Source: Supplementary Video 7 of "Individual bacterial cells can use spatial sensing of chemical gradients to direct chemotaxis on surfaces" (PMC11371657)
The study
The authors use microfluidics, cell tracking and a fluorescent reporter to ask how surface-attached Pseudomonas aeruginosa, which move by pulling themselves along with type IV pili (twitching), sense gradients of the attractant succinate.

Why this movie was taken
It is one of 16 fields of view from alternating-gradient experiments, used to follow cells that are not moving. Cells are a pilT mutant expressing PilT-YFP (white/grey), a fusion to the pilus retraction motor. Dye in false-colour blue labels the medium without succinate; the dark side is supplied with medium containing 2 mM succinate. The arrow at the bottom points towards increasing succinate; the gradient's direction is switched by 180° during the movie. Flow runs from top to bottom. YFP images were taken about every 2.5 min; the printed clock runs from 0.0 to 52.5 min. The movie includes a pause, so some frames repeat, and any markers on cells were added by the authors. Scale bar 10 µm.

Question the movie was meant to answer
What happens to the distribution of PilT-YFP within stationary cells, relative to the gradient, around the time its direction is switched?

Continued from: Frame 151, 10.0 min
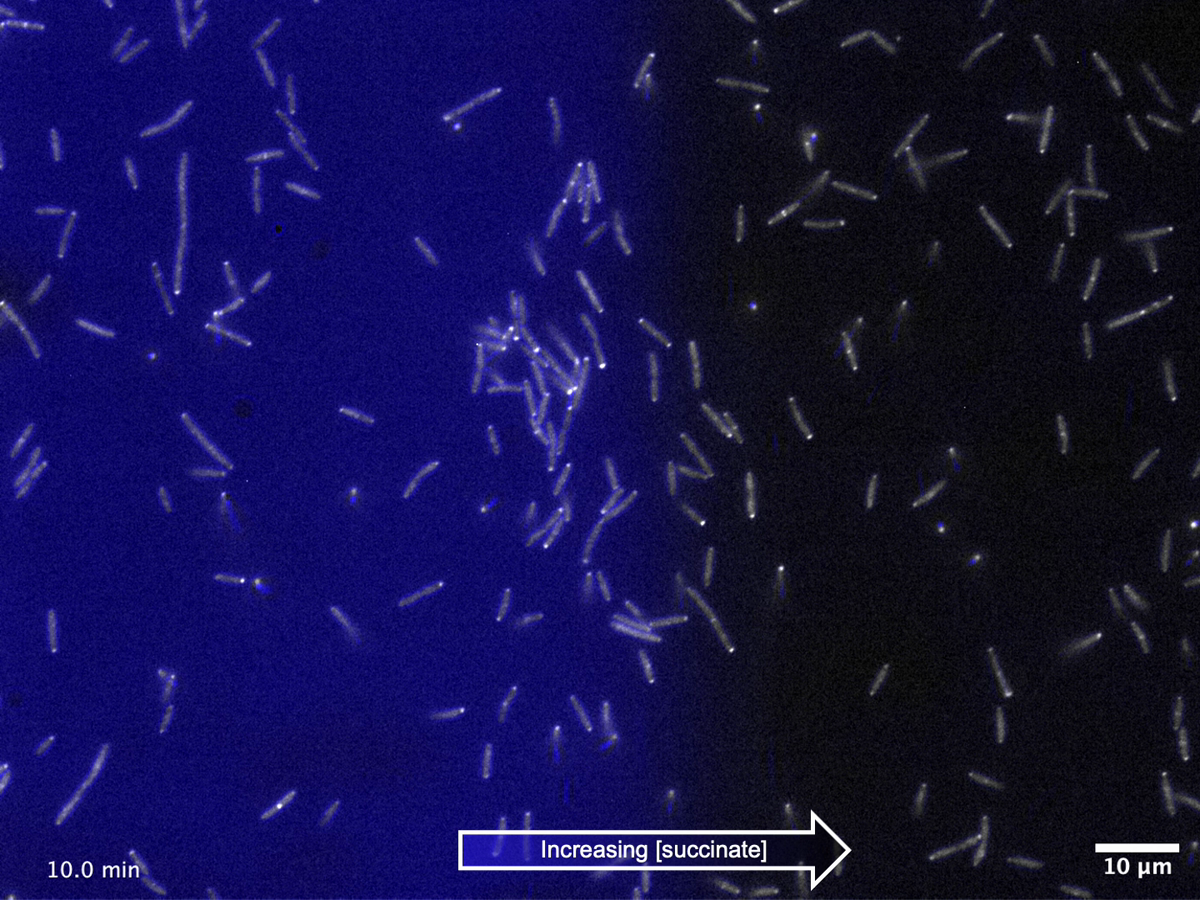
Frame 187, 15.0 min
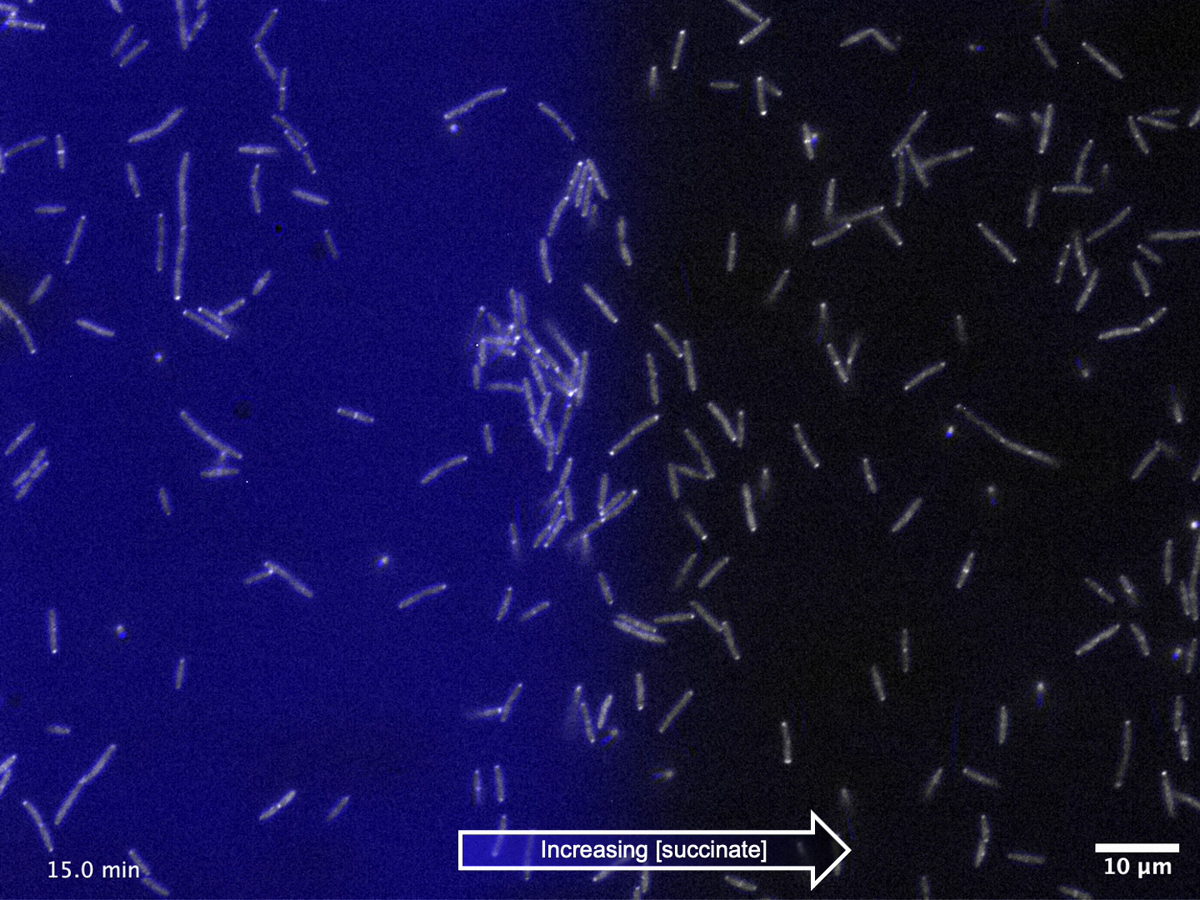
Division may be creating new poles while the attached population keeps reshuffling. A long rod just on the succinate side, kinked at 10.0 min, becomes two offset rods by 12.5 min and remains so at 15.0 min. Two neighbours slipping apart would look similar, but this supports the mid-cell PilT-YFP spots as division sites.

A much longer cell or unseparated chain, about 14 µm, arrives deeper in the succinate side by 12.5 min with one end bent, then settles straighter. It was probably carried in by flow, since it appears within one interval.

The rod with the very bright pole at the crowd's edge leaves its place, so that pool will not serve as a stationary example. A rod with a similarly bright pole, possibly the same cell, lies downstream and then settles across the interface.

The interface has drifted about 6 µm into the succinate-free side without reversing, slightly changing exposure for cells there. Stationary rods mostly keep their spots. Near the interface the shared bias is now hard to miss: at 12.5 min eight of nine separable rods are clearly brighter at the up-gradient pole, and at 15.0 min six of nine, with none the other way. Distant rods remain evenly split, as expected if the steep gradient sets it.

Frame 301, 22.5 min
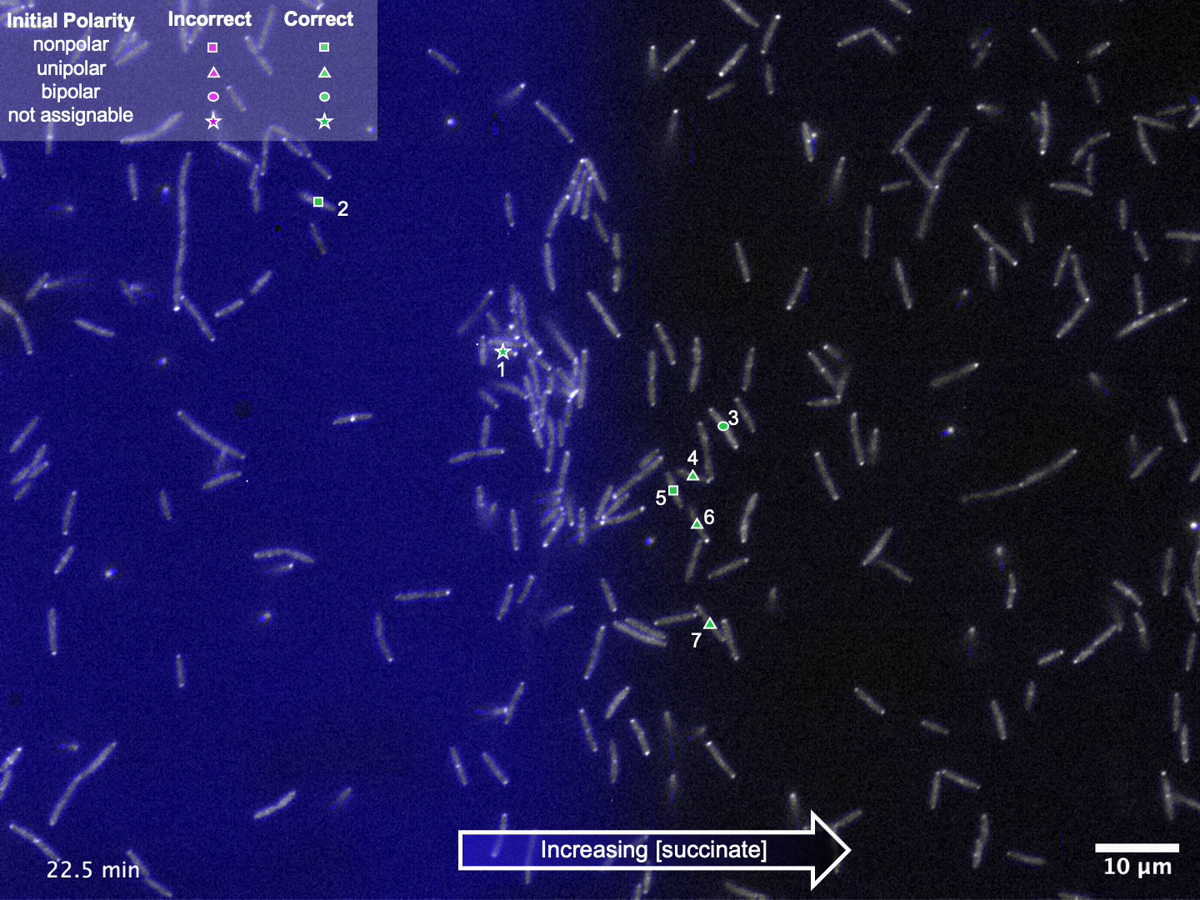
The cells about to be tested still face the original gradient, and seven are now tagged by the state of their motor pools. The key sorts them by 'initial' polarity, so the tags describe starting states, and the 'correct' score all seven carry probably refers to a shift still to come when the gradient turns. Cell 6 is strongly unipolar, its up-gradient pole about three to four times brighter than the other in the exposures just before tagging. Cell 4 leans the same way by about 1.7-fold, though that pole touches a neighbour, and cell 7 leans weakly. Cell 3 is bipolar with nearly equal poles, cells 2 and 5 are nonpolar, and cell 1 is buried in the crowd. Motor could therefore relocate from an opposite pole in some cells and be recruited from the body in others. Five sit just on the succinate side of the interface, where the difference across a cell is large, but cell 2 lies deep in the succinate-free medium, where it should be shallow.

Across the other rods near the interface, the up-gradient bias persists at 17.5 min but is evenly split at 20.0 min, so it fluctuates.

The unusually long cell swings to a new angle by 20.0 min and then holds, while others pivot or leave. The long rod in the succinate-free medium keeps its bright downstream pole.

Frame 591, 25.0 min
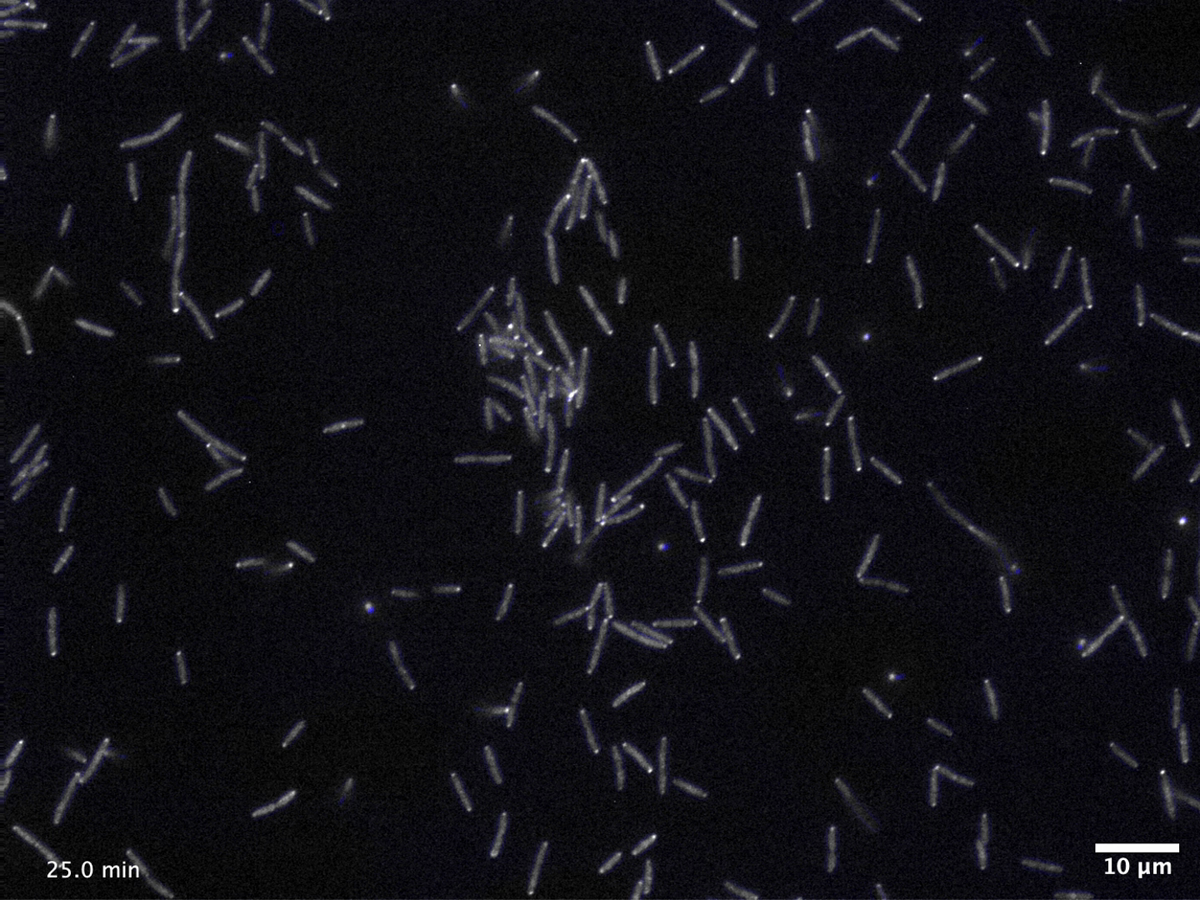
The cells have lost their directional cue. By 25.0 min the dye marking succinate-free medium is gone from the whole field, as is the gradient arrow, so the switch is probably under way. Rods on the formerly succinate-free side are probably now bathed in succinate, with little difference between their poles. That passing rise in concentration is a different stimulus from a reversed gradient, so motor changes here could reflect either.

Much of the crowd at the old interface, and rods at most of the tagged positions, stay put with no obvious shared PilT-YFP shift. This agrees with motor pools lasting minutes, although the tags hid some bodies before. Elsewhere rods pivot, leave or arrive. The unusually long cell swings again after holding, keeping its mid-cell spot, perhaps pushed by changing flow.

On the formerly succinate-free side, a rod about 6 µm long gives way to two short, aligned rods with a gap, probably separated daughters.

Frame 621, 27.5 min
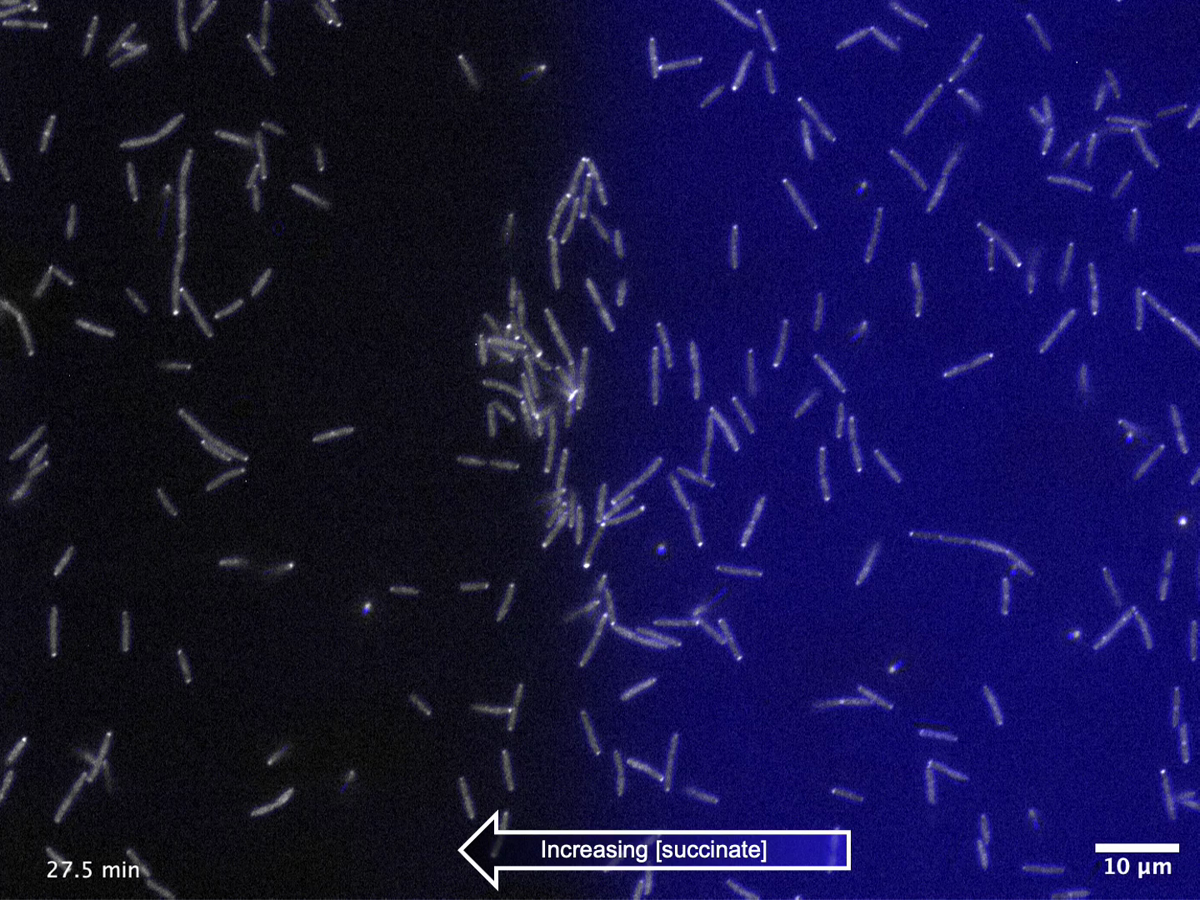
The succinate gradient has now reversed: the dye is back on the side that was rich in succinate, confirming the 25.0 min frame as mid-switch. Without moving, cells aligned across the interface have had their up- and down-gradient poles exchanged. Cells farther away mainly experience a gain or loss of succinate, so rods near the interface give the cleanest test of direction sensing.

Motor has not yet crossed over, but the old bias has gone. Near the interface, clearly brighter poles now face both ways, six toward the old up-gradient side and four toward the new. Tagged cell 6 keeps its old pole more than three times brighter than the new up-gradient one, while cell 4's poles have become nearly equal, as motor falls at the old pole. This is what a redistribution taking several minutes would look like at its start. The crowd's brightest cluster persists too, but several cells' poles meet there, so it says little about any one motor pool.

A rod about 7 µm long beside the crowd becomes two short, aligned rods with a gap, probably separated daughters. The unusually long cell pivots again, and other rods leave or arrive, perhaps through twitching, flow or reattachment.

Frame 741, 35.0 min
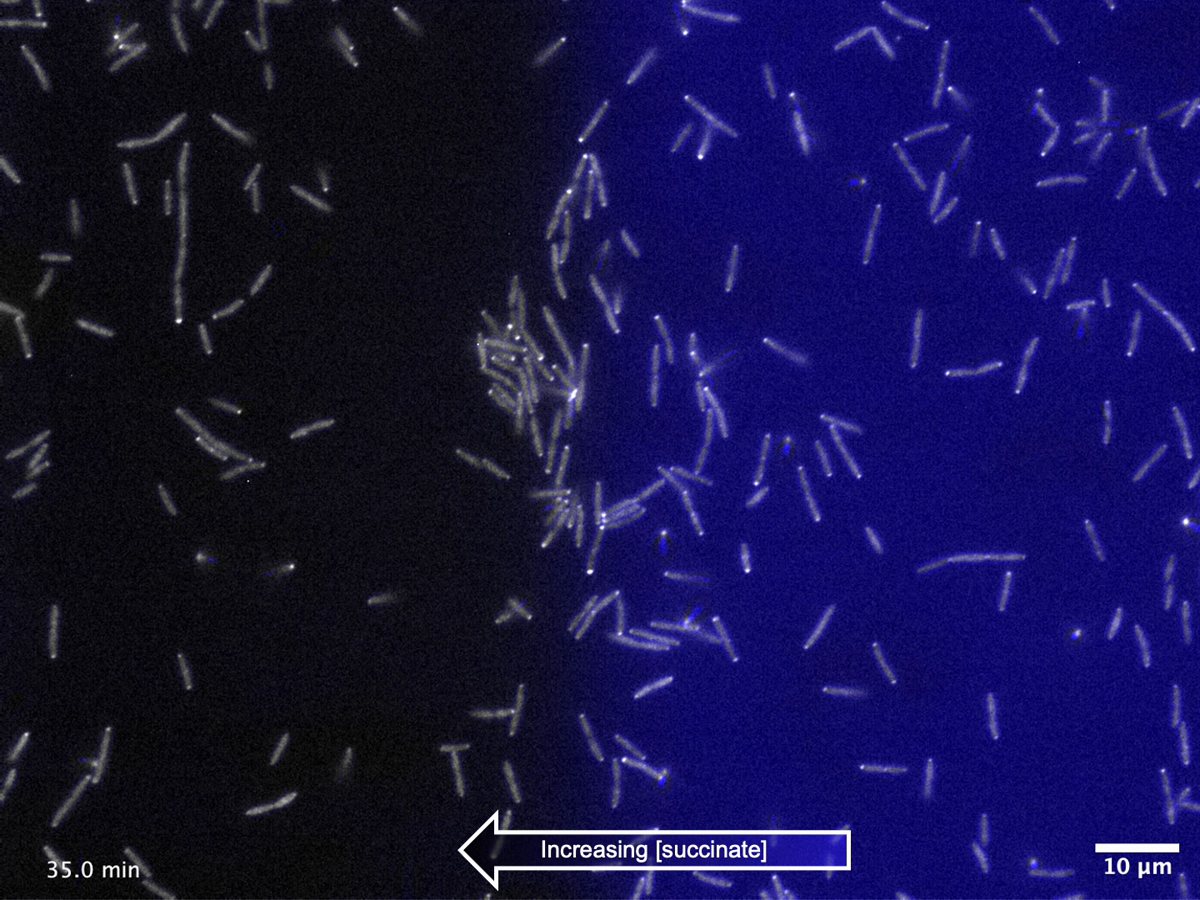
Stationary cells near the interface are moving their retraction motors to the pole that now faces succinate. Tagged cell 3 had nearly equal poles until 30.0 min; by 32.5 min its new up-gradient pole is about 2.7 times brighter than the other. Tagged cell 4 flips outright: its old bright pole, 1.7 times brighter before the switch, becomes the dim one at about half the brightness of the new. Tagged cell 6 builds a pool at its new up-gradient pole, reaching parity with the old one by 35.0 min. From 30.0 to 35.0 min, clearly brighter poles among all separable rods near the interface face the new up-gradient side in 14 cases and the old in 3. Crowding hides cells 1, 5 and 7, and cell 2, far from the steep gradient, shifts only slightly. Other work finds PilT at the leading pole, relocating during reversals [PMC12632253], so these cells are probably re-aiming.

Cell 3 then advances about 2.5 µm upstream with its brightened pole in front. Flow cannot push a cell that way, so this is probably twitching powered by PilT-YFP.

On the succinate-free side, several rods come together by 32.5 min into a pole-to-pole cluster. Touching poles merge their signals, so bright contacts should not be read as recruitment within one cell.

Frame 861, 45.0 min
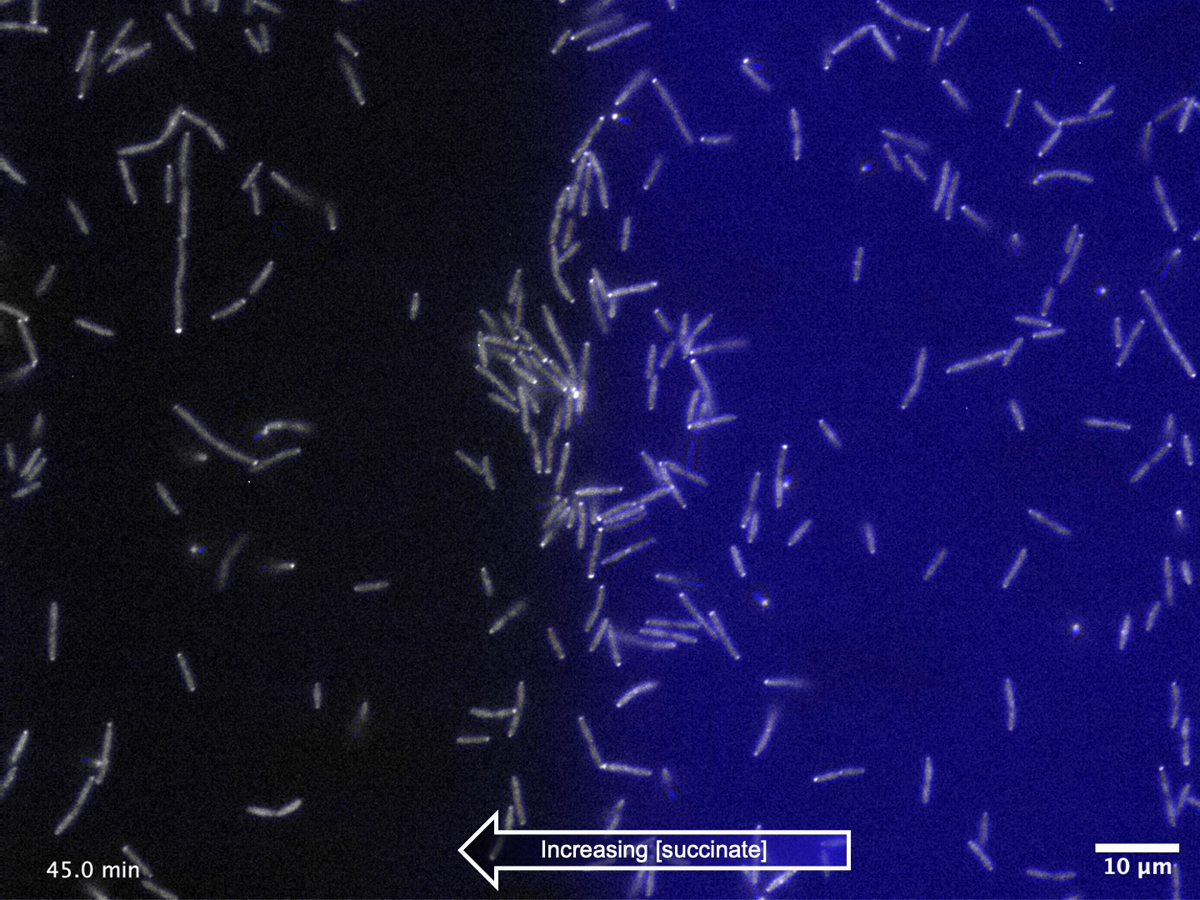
The new polarity holds, and tagged cells now travel along it. Cell 4 keeps its new up-gradient pole about twice as bright as the old one at 42.5 and 45.0 min, and its old pole stays dim. Cell 6 is bright at both poles at 37.5 min and then favours the new one, though neighbours overlap it. Among separable rods near the interface from 37.5 to 45.0 min, clearly brighter poles face up-gradient in 25 scorings and down-gradient in 10, while distant rods show little preference. Cell 6 slides about 4 µm upstream and toward succinate between 32.5 and 40.0 min, and cell 3 continues upstream. Movement against the flow, led by the up-gradient pole, points to pilus retraction.

Cells are also growing. The long rod on the succinate-rich side, perhaps a chain of unseparated cells, lengthens from about 21 to 24 µm, both ends moving outward from a fairly steady middle. Its downstream pole stays bright, so a pool can persist through growth, but it lies along the flow and says little about gradient sensing.

On the succinate-free side, rods gather into a fan with their poles meeting by 42.5 min, and the chain below it breaks by 45.0 min, so pole-to-pole contacts are reversible. The unusually long cell there bends, then is gone by 42.5 min.

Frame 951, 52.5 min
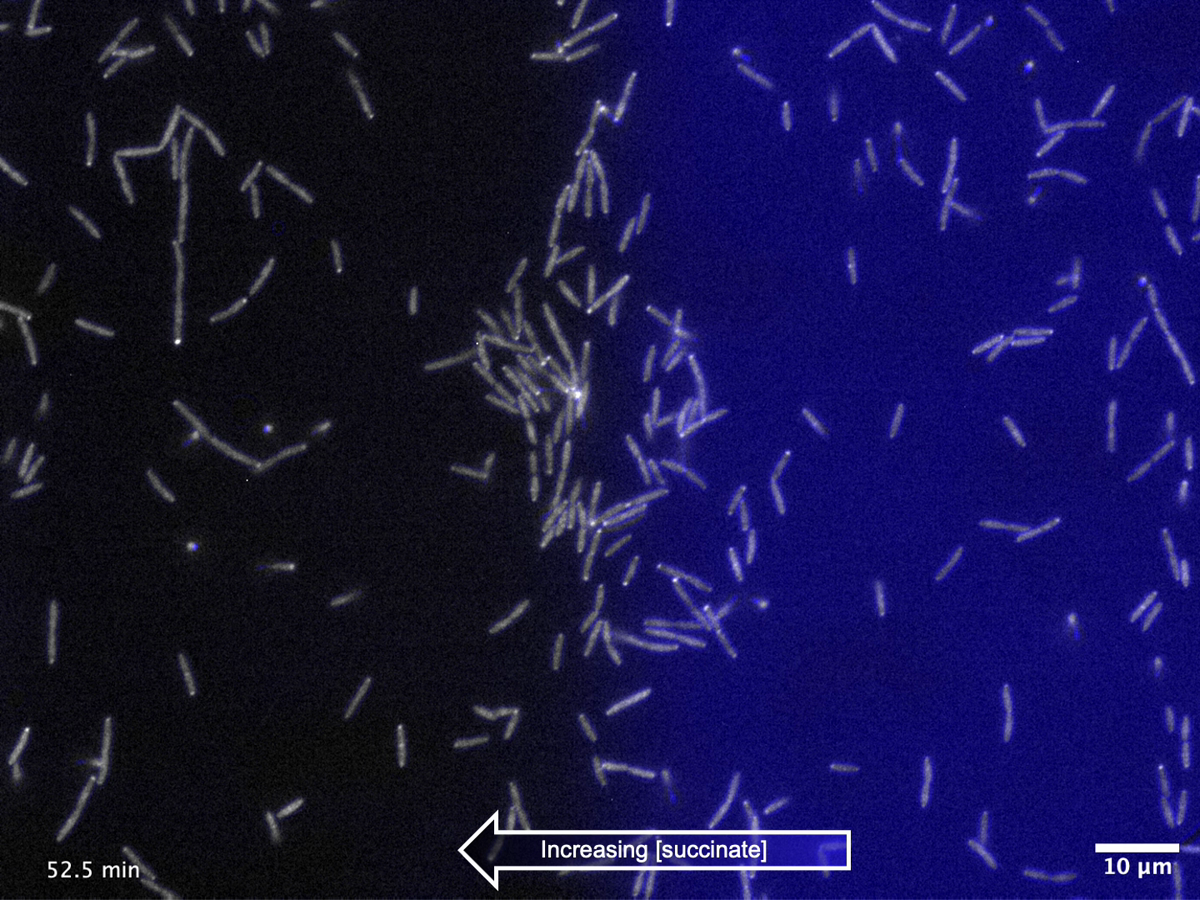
Cell division is now changing which poles exist, 25 min after the dye showed the reversed gradient in place. Just on the succinate-free side, a rod pinched at its middle and starting to offset at 45.0 min is two rods with a clear gap by 47.5 min, and a bent pair deep in the succinate-rich side separates at its kink; both are probably daughters parting. Each daughter has one old and one new pole, so PilT-YFP asymmetry could come from pole age as well as succinate. The long rod extends to about 26 µm, and a step along its length shows it is probably at least two cells end to end. Its downstream pole stays bright.

The up-gradient preference near the interface is weaker: clearly brighter poles face succinate in 10 scorings and away in 5. Tagged cell 6 carries similar pools at both poles at 47.5 min. A polarity set by the gradient therefore seems dynamic rather than locked, and fresh divisions, new arrivals and contacts may dilute it.

The crowd's brightest cluster spreads as more poles converge there, so its growth is not recruitment within one cell. Another rod joins the crowd's succinate-rich edge by 50.0 min, while the fan partly disperses. The interface creeps about 2 µm toward the succinate-free side.

